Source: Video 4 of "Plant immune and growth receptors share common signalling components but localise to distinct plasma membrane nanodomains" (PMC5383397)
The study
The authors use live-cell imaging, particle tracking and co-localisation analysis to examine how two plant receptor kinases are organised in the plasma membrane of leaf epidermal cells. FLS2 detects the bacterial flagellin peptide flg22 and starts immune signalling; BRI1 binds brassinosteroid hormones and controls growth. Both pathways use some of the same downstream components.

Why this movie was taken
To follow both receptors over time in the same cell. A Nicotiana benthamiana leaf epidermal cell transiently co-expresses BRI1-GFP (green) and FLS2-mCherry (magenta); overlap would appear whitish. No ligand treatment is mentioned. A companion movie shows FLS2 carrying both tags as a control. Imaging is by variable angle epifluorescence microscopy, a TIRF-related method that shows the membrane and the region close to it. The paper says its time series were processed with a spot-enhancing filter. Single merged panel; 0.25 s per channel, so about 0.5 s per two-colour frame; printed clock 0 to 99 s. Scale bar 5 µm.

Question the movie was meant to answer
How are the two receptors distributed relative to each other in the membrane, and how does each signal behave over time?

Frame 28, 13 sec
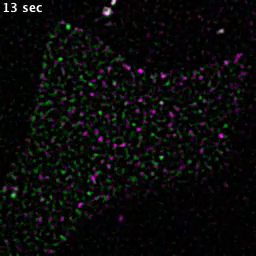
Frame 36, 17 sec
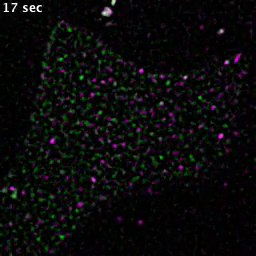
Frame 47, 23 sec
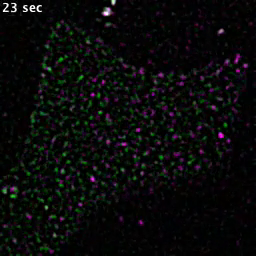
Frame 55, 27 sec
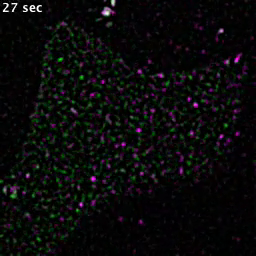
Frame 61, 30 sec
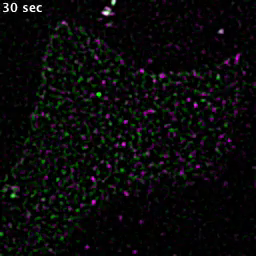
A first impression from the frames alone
BRI1 and FLS2 appear to take turns at one cell corner, a few tenths of a micrometre apart. Frames: a BRI1-GFP punctum stands at the corner tip from about 8 to 17 s. FLS2-mCherry is prominent beside it (roughly 0.4 µm away) at about 30-33 s. BRI1 is back at its original spot at about 37-48 s, and FLS2 stands out at the corner again at about 56-62 s. The notes record only the first BRI1 arrival. Inference: a change in membrane depth or focus should move both signals in the same direction, so opposite-phase occupancy would need receptor-specific gain and loss, such as competition for a shared scaffold, alternating delivery to one trafficking site, or mutual exclusion. Only about four episodes are seen on sampled frames, so chance is a serious alternative.

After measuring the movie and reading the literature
Two receptors do not alternate at cell corner
A growth-receptor spot leaves and returns to one cell corner, but in this single cell the immune-receptor signal beside it overlaps both visits and briefly sits on the same spot, so strict turn-taking is not there.

The first reader saw BRI1 and FLS2 taking turns at the narrow corner of one cell. The raw, unfiltered channels and a swapped-tag movie that would test this best are not available; what follows rests on filtered, compressed video of one corner.

Half of the observation holds. A BRI1-GFP spot stands inside the tip during frames 14-36, fades, and is bright again within a pixel of the same place during frames 68-97. The field does not drift.

Strict turn-taking does not hold. FLS2 at the tip, about 0.6 µm away, is bright in frames 23-32, 38-40, 49-71 and 81-97, so it overlaps both BRI1 episodes. At frames 67-76 FLS2 also sits on the BRI1 site as BRI1 returns, and the pixels turn white. The FLS2 seen at 56-62 s is a different punctum. One measurement leans the other way: tip FLS2 is weaker in the first BRI1 episode than in the gap, 65 against 87, although it is as strong in the second episode as in the gap. A stricter detector finds no FLS2 event in the first episode, which is how sampled frames could suggest alternation.

Across the cell, alternating chains of four or more events occur at 15 of 289 BRI1 sites, 5.2%, against 4.9% after time shifts. The FLS2/FLS2 control gives 10.2% against 10.2%. The corner itself reaches three. Injected alternation is recovered in 80 of 100 trials, so the test can see it. Neighbouring pairs are no more anticorrelated than distant ones. A single special site cannot be excluded by such counts.

BRI1's return to its place is less ordinary than I first wrote. Nine of 76 BRI1 sites that dimmed became bright again, against 2.9 expected at places of equal residual brightness. The excess is seen for FLS2 in this cell too (9 of 43, against 2.3), but not in the native Arabidopsis movies after brightness matching. With a stricter definition of 'off', 2 of 54 BRI1 sites return and the corner is not counted. Dim remnants that brighten again are therefore a likely part of it. Figure 6H of the paper shows such a case: a BRI1 plateau on a faint persistent line, and an FLS2 line that drops out and returns.

The best reading is separate clusters that come and go without detectable exclusion (about 78%, inferred). Why BRI1 brightens, and whether the spots are membrane clusters or vesicles, is untested. The joint rise at frames 67-70 is one event; bright FLS2 followed 2 of 13 BRI1 onsets, this one included. Nothing here supports competition for a shared site.

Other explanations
(a) Mutual exclusion or a shared scaffold: about 4%. For: weaker tip FLS2 in episode 1. Against: overlap and no population excess. Chance-level chains cannot exclude a rare special site.
(b) Focus or depth change: about 3%. Field drift is at most 0.05 px and the neighbour persists; local depth change of one vesicle is not excluded.
(c) Codec, filter or bleed-through: about 5%. Same-pixel channel correlation is 0.39 in both test and control movies, so the r = +0.65 at (67,25) is partly shared signal. But episode 1 was as bright with far less FLS2 at that point.
(d) Joint arrival of BRI1 and FLS2 at frames 67-70: about 10%. Bright FLS2 followed 2 of 13 BRI1 onsets, one of them this corner, against 3% at offset sites. Episode 1, at the same site, had no such rise (44 to 62).
(e) A persistent site or dim remnant that brightens again, accounting for BRI1's return (compatible with the main reading): 9 of 76 ended BRI1 sites return, against 1.2% at random places and 2.9 expected at places of equal residual brightness. So same-site return is above chance in this cell. My earlier 'not clearly unusual' is withdrawn. With a stricter off level only 2 of 54 return (0.4 expected, p = 0.05), and this corner does not qualify as a return.

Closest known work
Nearest: PMC5383397 (opened, source): same cell; Figure 6H shows the same kind of on/off episodes. It differs in not testing alternation or return to a site in the passages read. What is left as new is only a count of returns in filtered video, and one overlap event.
PMC5256950 (opened): BRI1-GFP and SERK3-mCherry clusters in Arabidopsis roots; some BRI1 clusters disappear; other partner.
PMC11268883 (opened): FLS2 single-particle lifetimes; FLS2 only.
PMC10329380 (opened): AtRGS1 appears on a pre-existing remorin signal and leaves; other proteins.
PMC8791635 (opened): FLS2 nanoscale organisation; BRI1 and alternation searched, nothing relevant found.
PMC5401915 (opened by word search): single endocytic events by TIRF; the only passage returned concerned tracking methods.

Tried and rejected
The first recurrence test missed this corner. The next found it (8 of 84 BRI1 sites, against 6.1% occupancy), but its null counted the whole movie at random places and was too lenient; it is replaced by time-matched and brightness-matched nulls, which changed the conclusion on BRI1's return. The looser count (108 against 6) includes threshold flicker. The first chain count (4.6% against 8.1 ± 1.9%) had no injected control and is replaced by a check. Joining the two FLS2 spots gives r = -0.22, inside the uninjected range of -0.45 to +0.41. A check failed with an index error.
The time-matched excess is present in all 6 channel tests. After brightness matching it remains at p below 0.05 in 3 of 6 (both channels of main, FLS2-mCherry of Video 3). With the strict off level it is below 0.05 in 2 of 6 (main FLS2, Video 2 BRI1).

